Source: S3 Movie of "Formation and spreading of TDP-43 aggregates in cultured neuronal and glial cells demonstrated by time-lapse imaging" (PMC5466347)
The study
The authors differentiate a rat neural stem cell line (1464R, from adult brainstem) into neurons and glia with retinoic acid, use adenoviruses to make them express fluorescently tagged human TDP-43, a protein found in cytoplasmic deposits in ALS and frontotemporal lobar degeneration, and follow the protein and the living cells by time-lapse fluorescence imaging, with or without proteasome inhibition.

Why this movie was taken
It is one of the recordings of neurons given the proteasome inhibitor MG-132 (0.5 µM), added just before imaging. Green is EGFP driven by the neuronal tubulin beta III promoter (line 1464RTBB3pEGFP), marking neurons. Red is DsRed-tagged TDP-43, both full-length wild type and a C-terminal fragment (residues 208-414), transduced two days earlier; the two forms share the same colour. Single merged panel, deconvolved. One image every 20 min; the printed clock runs from 0 to 27 h. Scale bar 15 µm.

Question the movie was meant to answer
Under proteasome inhibition, how do the distribution of red TDP-43 and the state of the neurons in the field change over time, if at all?

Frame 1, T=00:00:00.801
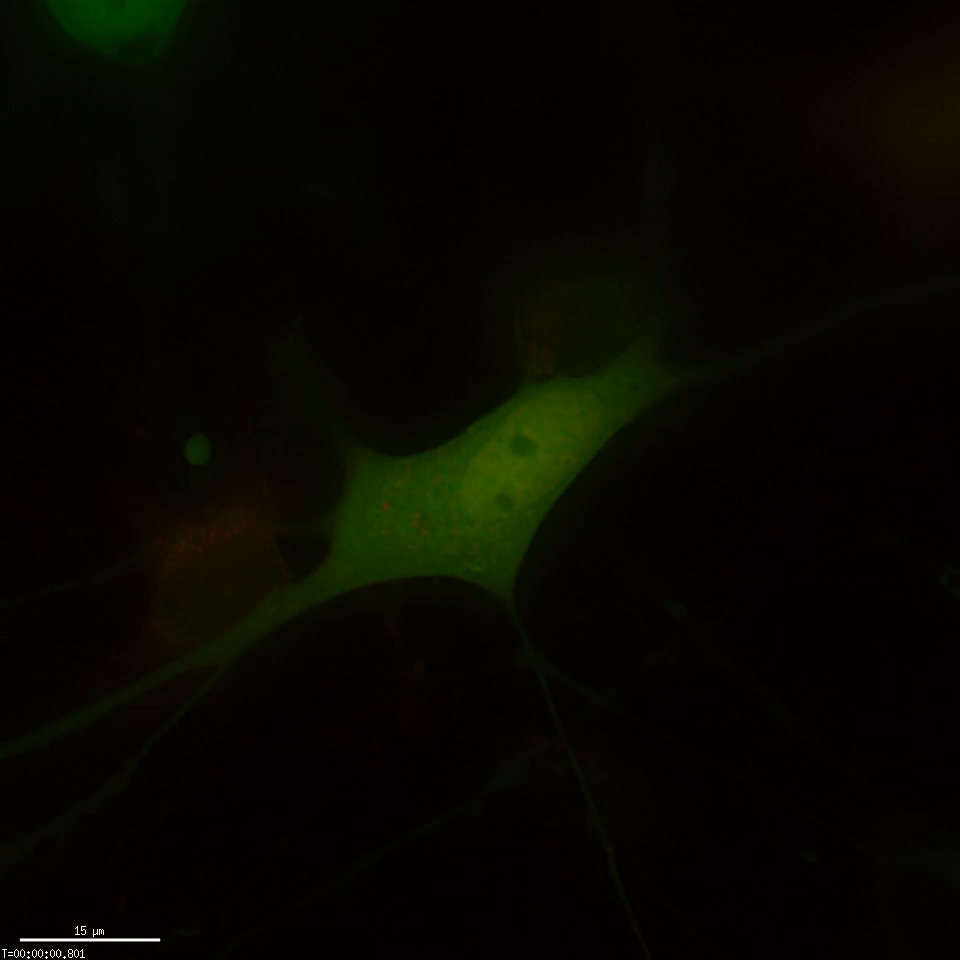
TDP-43 is an RNA-binding protein that shuttles between nucleus and cytoplasm but normally resides mostly in the nucleus, where it regulates splicing and RNA stability. The full-length protein carries a nuclear localization signal. The 208-414 fragment lacks it but keeps the aggregation-prone, glycine-rich tail, so it tends to stay in the cytoplasm. In other cells proteasomes degrade soluble TDP-43, both full-length and fragment, while autophagy clears aggregates [PMC3953816]. MG-132 has just been added to block the proteasome, so the movie asks whether TDP-43 then accumulates or relocates, and whether the neuron survives.

At the start, the central neuron looks healthy: its soma is spread and smooth-edged, with several continuous neurites, all filled by tubulin beta III promoter-driven EGFP. DsRed-TDP-43 is concentrated in the oval nucleus, about 1.8 times the nearby cytoplasm, while soluble EGFP reaches only 1.3 times, so the enrichment is not just cell thickness. It is finely mottled and spares two dark bodies, probably nucleoli, which also hold less EGFP. Fainter small puncta lie in the cytoplasm beside the nucleus. These could be small fragment assemblies or DsRed held in lysosomes, which it resists; since both TDP-43 forms share one tag, the frame cannot separate them. Two neighbouring cells with little EGFP, perhaps glia or less mature cells, also carry granular TDP-43 signal next to their nuclei. No large inclusion is visible, so this serves as the baseline.

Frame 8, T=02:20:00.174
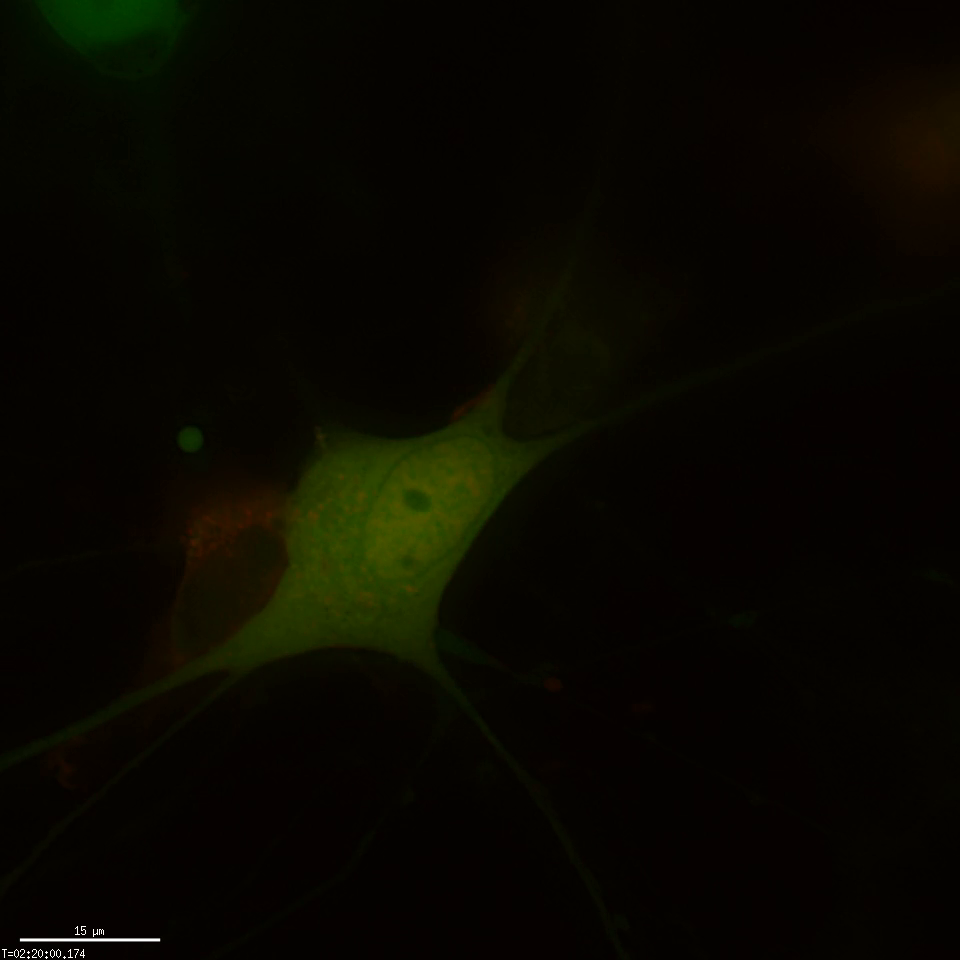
The neuron stays alive and motile through these first hours of proteasome block, while TDP-43 builds up throughout the cell and fastest in the cytoplasm. Cytoplasmic DsRed rises about 1.5-fold and nuclear DsRed about 1.3-fold, narrowing the contrast between them from 1.8 to 1.6, and small puncta now spread more widely around the nucleus. EGFP stays steady, so the change is a real gain in DsRed rather than bleaching of EGFP. Because the nucleus also gains, and keeps its mottled pattern and signal-poor probable nucleoli, export from the nucleus does not explain it. Proteasome block slows breakdown of both full-length TDP-43 and fragment in other cells [PMC3953816], so both may be accumulating, with fragment probably favouring the cytoplasm; continuing adenoviral expression would look similar. The puncta have not merged into a large inclusion.

The soma also shifts toward its thick neurite while distant neurite segments stay nearly in place, so this is cell movement rather than stage drift. The nucleus travels roughly 13 µm, from one end of the soma to near its centre, probably pulled by microtubule motors and actomyosin. Behind it the cytoplasm narrows into two processes, and a short, broad process on the opposite side thins and withdraws. Continuous neurites and a smooth soma argue against early degeneration.

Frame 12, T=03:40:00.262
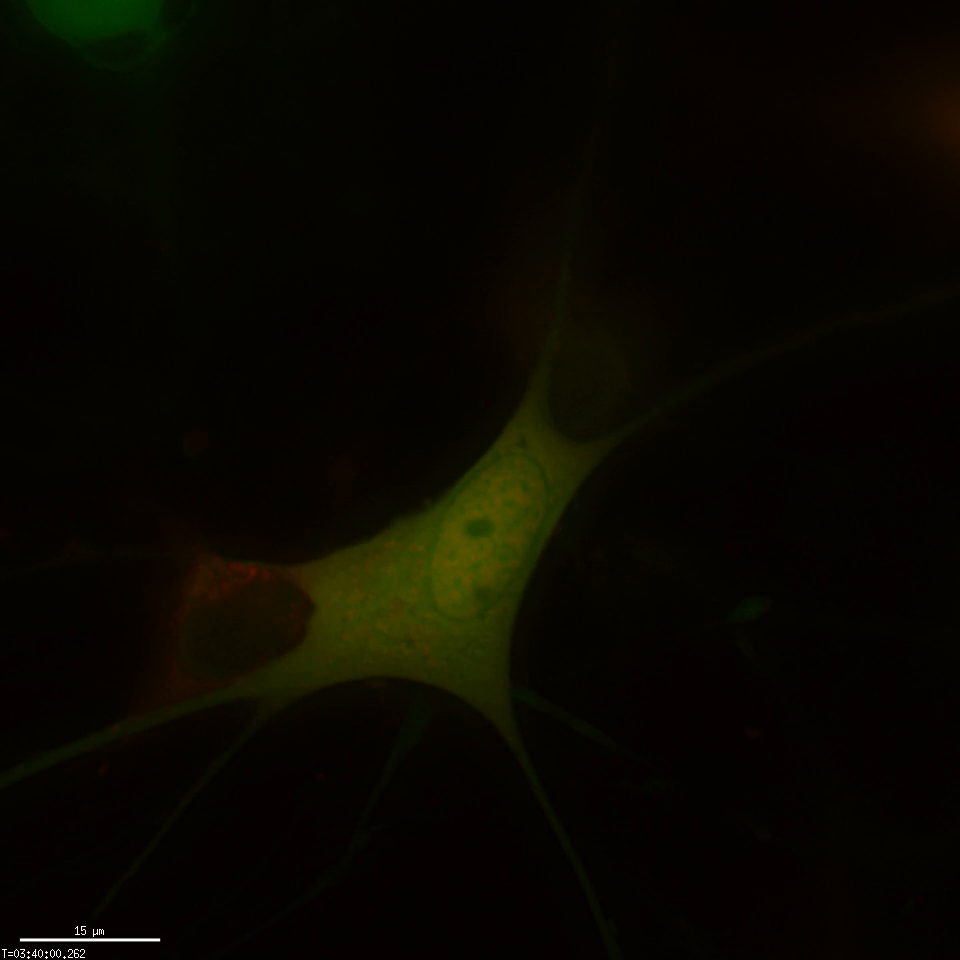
The neuron is under tension and loses an anchor. The corner of its soma near the granular neighbour stays pinned for about 40 minutes, then lets go by 03:20, leaving a smooth, taut edge. The nucleus makes its largest step, about 4 µm, in that same interval, and ends about 7 µm closer to the forked processes, becoming slimmer. This probably reflects adhesion release followed by actomyosin recoil. The nucleus is now backtracking from its earlier travel, which looks more like shifting traction than steady migration.

TDP-43 keeps rising while EGFP stays level, mostly as diffuse signal in both compartments, with the cytoplasm gaining slightly faster, so soma and nucleus differ less. Continued build-up fits impaired clearance, although ongoing expression remains possible. The puncta stay small and scattered, with no inclusion, and the nucleus keeps its mottled TDP-43. The main neurites remain continuous, so this shape change looks like remodelling by a living cell, not degeneration.

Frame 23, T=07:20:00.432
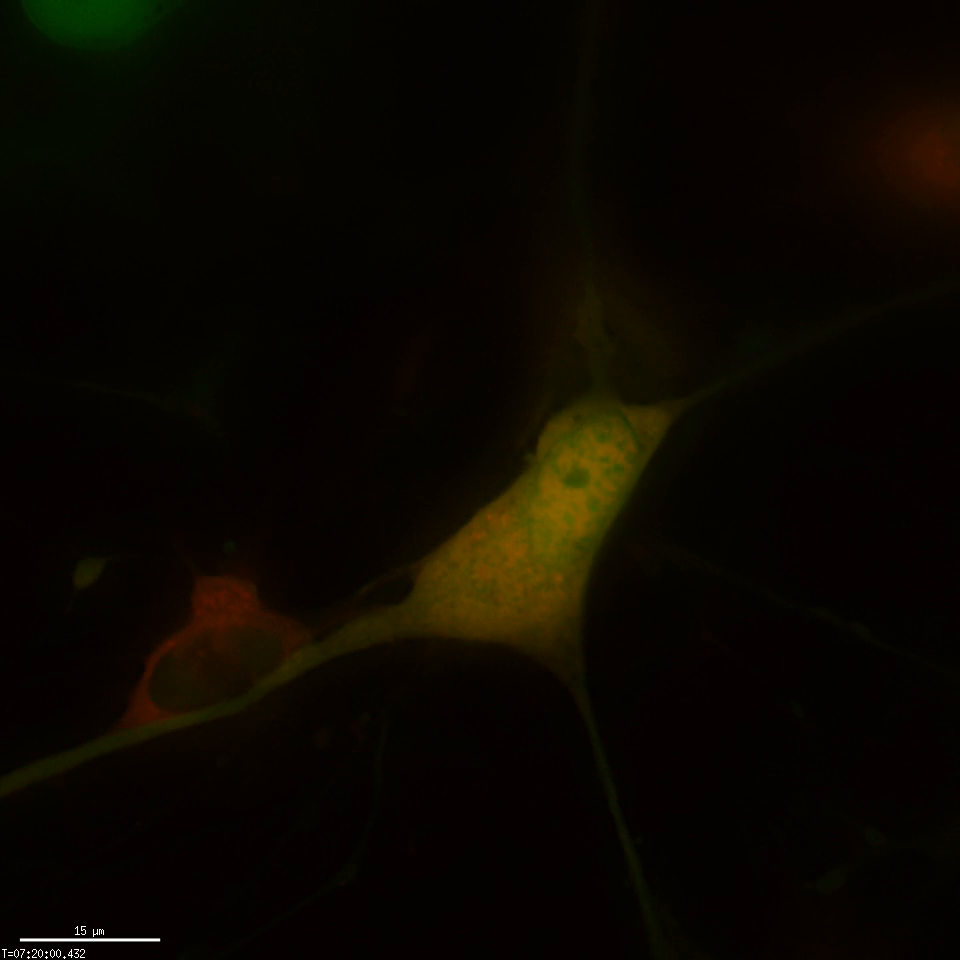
The neuron is pulling its soma away from the granular neighbour and compacting, and this looks like a second, stronger release. Until about 06:00 the nucleus barely moves, while a gap opens beside the neighbour and the last bridge thins to a strand. Soma and nucleus then shift about 10 µm in 80 minutes toward the forked processes, drawing former soma out into the thick neurite. Actomyosin contraction after adhesion loss probably drives this. A thin side process near the thick neurite is also lost from view, but the main neurites stay continuous: remodelling or early stress, not clear degeneration.

TDP-43 loses its nuclear preference by about 07:00. The neuron's total DsRed is now about 2.5 times its starting value while total EGFP is nearly unchanged; nuclear DsRed has more than doubled, but perinuclear cytoplasm has gained more, so the nucleus is no longer more enriched in DsRed than in soluble EGFP. This fits accumulation that fills the cytoplasm rather than emptying of the nucleus. Cytoplasmic puncta beside the nucleus become brighter and more numerous. The neighbour's cytoplasm also gains signal around a dark nucleus, consistent with fragment accumulation, though expression could contribute. In the neuron's nucleus, TDP-43 mottling coarsens around larger signal-poor patches, perhaps from redistribution or nuclear deformation. No large inclusion has formed.

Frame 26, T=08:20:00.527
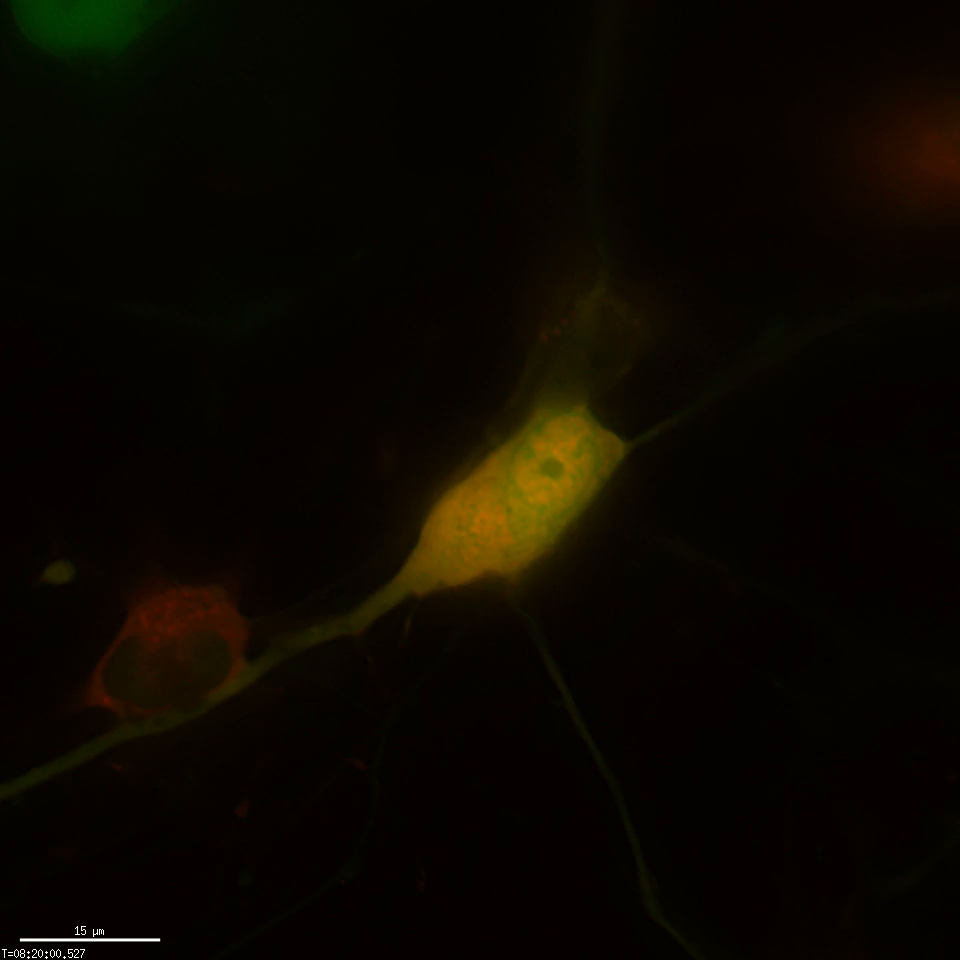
The neuron now rounds up: its spread, three-cornered soma contracts into a compact spindle. The change is slight until 07:40, then fast. The corner feeding the lower neurite retracts about 11 µm by 08:20, leaving that neurite joined by a thin base with fine strands nearby. The last bridge toward the granular neighbour also disappears. This probably reflects further adhesion loss and actomyosin contraction; proteotoxic stress could cause it, but one cell cannot prove that. The main neurites remain continuous and the soma has not blebbed, so it is not visibly dying.

The nucleus shortens and becomes rounder, keeping TDP-43 and one distinct, probably nucleolar, gap. Soma thickening brightens EGFP and DsRed together, but the neuron's total DsRed no longer climbs, so the rapid build-up of the first seven hours has levelled off even though the cell is still intact. Cytoplasmic puncta crowd beside the nucleus into hazier patches, not a discrete inclusion.

The neuron's front now lies against the dim, EGFP-poor neighbour that has been beside it since the start. That cell, with its small DsRed puncta, sits between and under the neuron's forked processes.

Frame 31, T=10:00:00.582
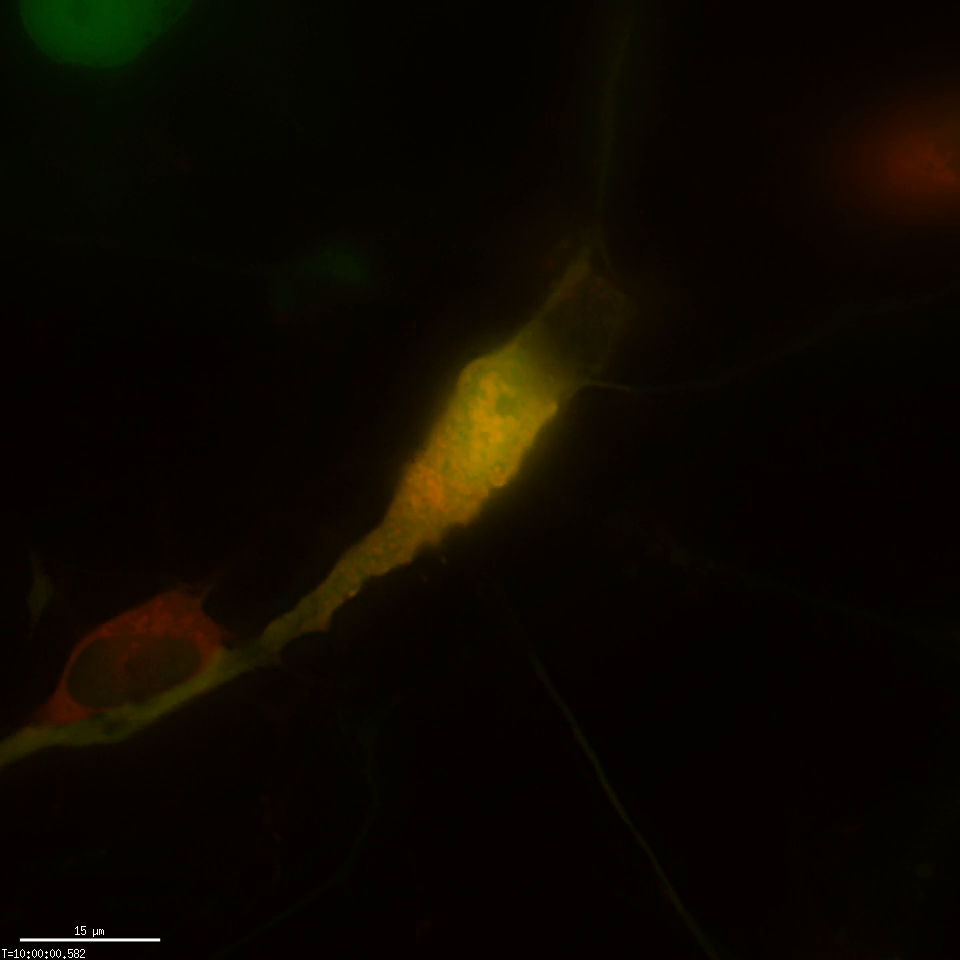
The neuron stops compacting and abruptly stretches, after losing anchors on its flank. Up to 09:40 the soma tightens around the nucleus, its right-hand neurite thins to a strand, and the lower neurite's base fades until no connection to the soma is visible. That could be severing or thinning below detection; the distal part remains straight, so it is probably still attached to the substrate. Within the next 20 minutes the nucleus moves about 7 µm toward the dim neighbour and narrows, while perinuclear cytoplasm is drawn into the thick neurite. Traction along the remaining axis, released as side adhesions fail, probably drives this.

The freed margin and widened neurite are now scalloped. This is the first irregular contour, perhaps membrane buckling, small blebs or uneven detachment, so early injury is possible but not established. An EGFP-filled strand of the neuron runs past the dim neighbour into the upward process.

TDP-43 puncta still cluster beside the nucleus without forming a discrete inclusion, and the mottled nuclear signal persists.

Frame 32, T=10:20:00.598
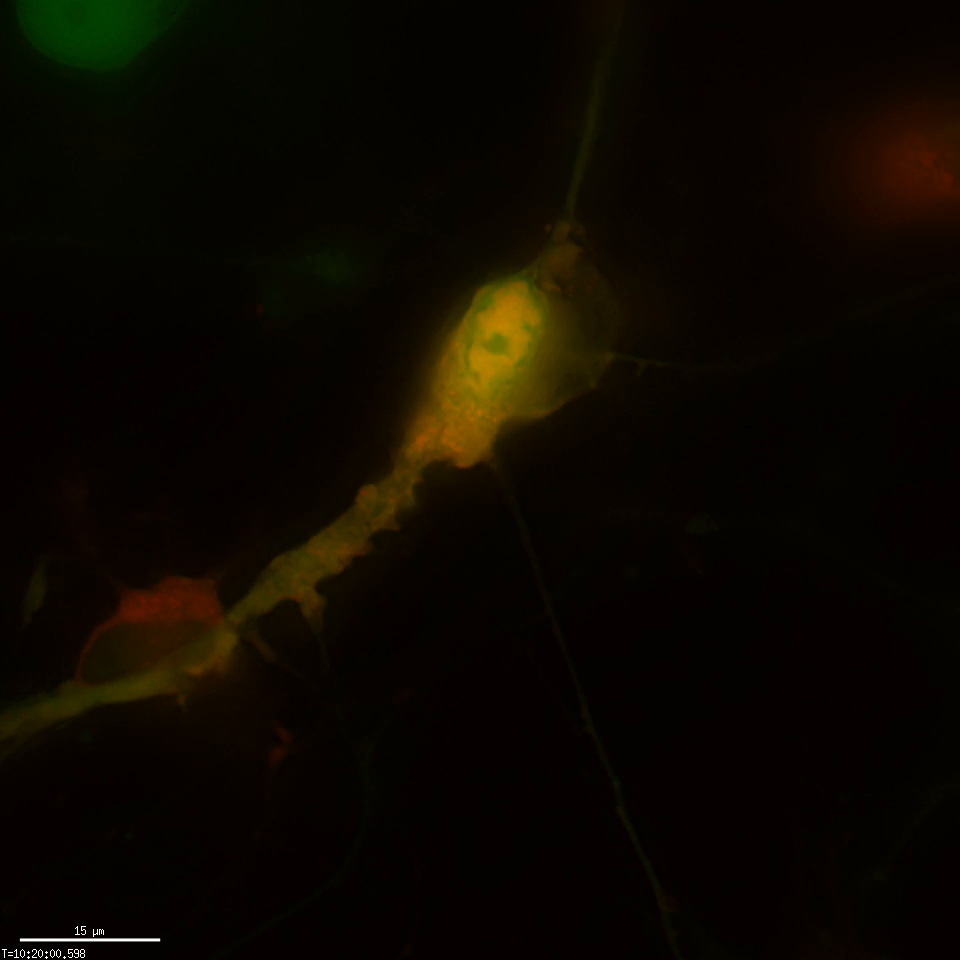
The neuron is translocating its soma, and the drive is now clearly along its long axis. The nucleus advances another 6 µm or so toward the upward process, and perinuclear cytoplasm follows it, leaving a narrow neck and a drawn-out trailing neurite. That neurite's margin has gone from scalloped to jagged, with points running into fine strands. This looks like membrane retracting between surviving adhesions, probably under actomyosin tension, more than apoptotic blebbing, although early injury remains possible.

The lower neurite can again be traced to the soma and has swung to a new, straight line, so its earlier disappearance was thinning or defocus, not severing. A rounded, EGFP-containing lobe of the neuron now spreads across the dim neighbour, and the upward process shines brighter, consistent with neuronal cytoplasm being pushed or drawn forward.

Nuclear TDP-43 now forms broad patches around a sharp, probably nucleolar, gap and a signal-poor rim. Redistribution is possible, but better focus could contribute. TDP-43 puncta trail behind the nucleus, still without a large inclusion.

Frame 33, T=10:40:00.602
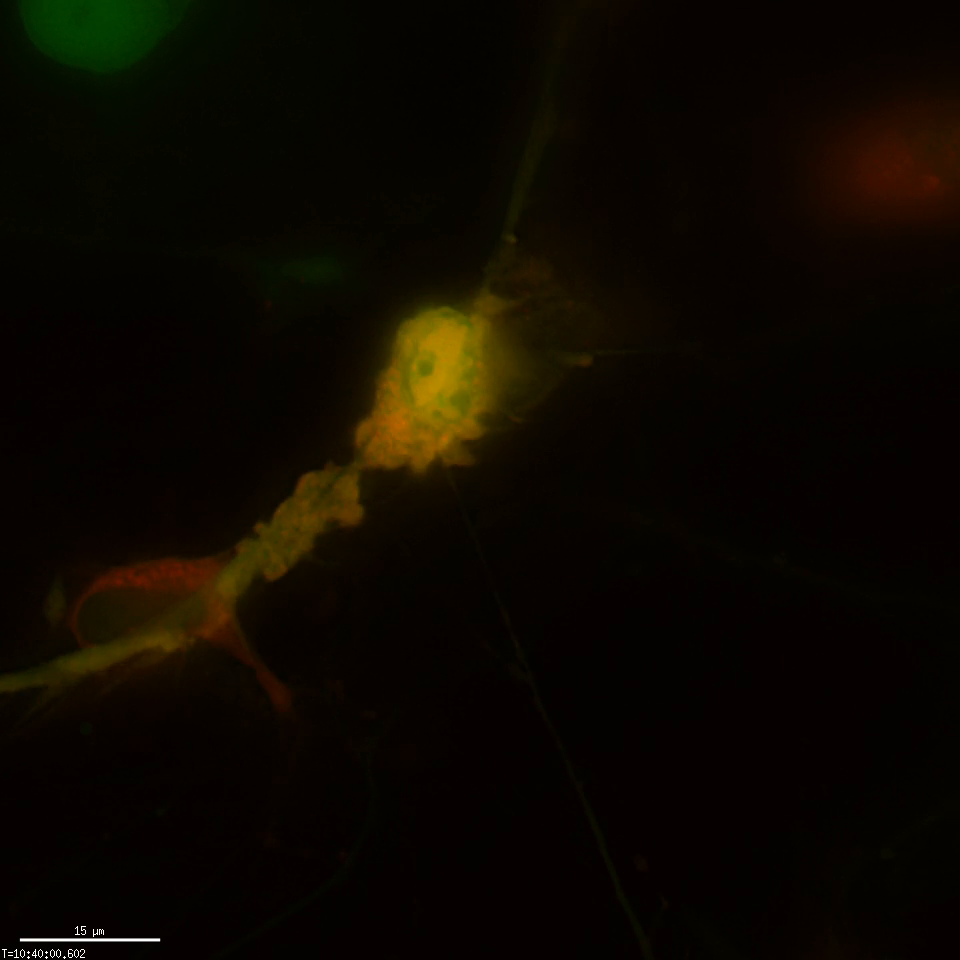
The neuron recoils: its leading attachments give way, and the soma contracts back toward the thick neurite. The nucleus reverses about 7-8 µm in 20 minutes, the lobe beside the dim body collapses to wisps, and the right-hand neurite is left as a strand ending in a small bulb. The upward process and lower neurite swing with the soma. This weakens my reading of directed translocation; an unstable tug-of-war between adhesions and actomyosin fits better.

The trailing neurite shortens into a lumpy mass joined to the soma by a very thin neck, and rounded lobes now cover both its flanks and the soma's rear. Blebbing or buckling of slack membrane is now more likely than retraction between adhesions, so early injury gains support. Still, the neuron retains EGFP and its nucleus is neither shrunken nor fragmented, so death is not established.

TDP-43 stays strong in the nucleus around a sharp, probably nucleolar, gap, while cytoplasmic puncta crowd behind it without a discrete inclusion. The granular neighbour now shows a TDP-43-containing process beneath the neurite.

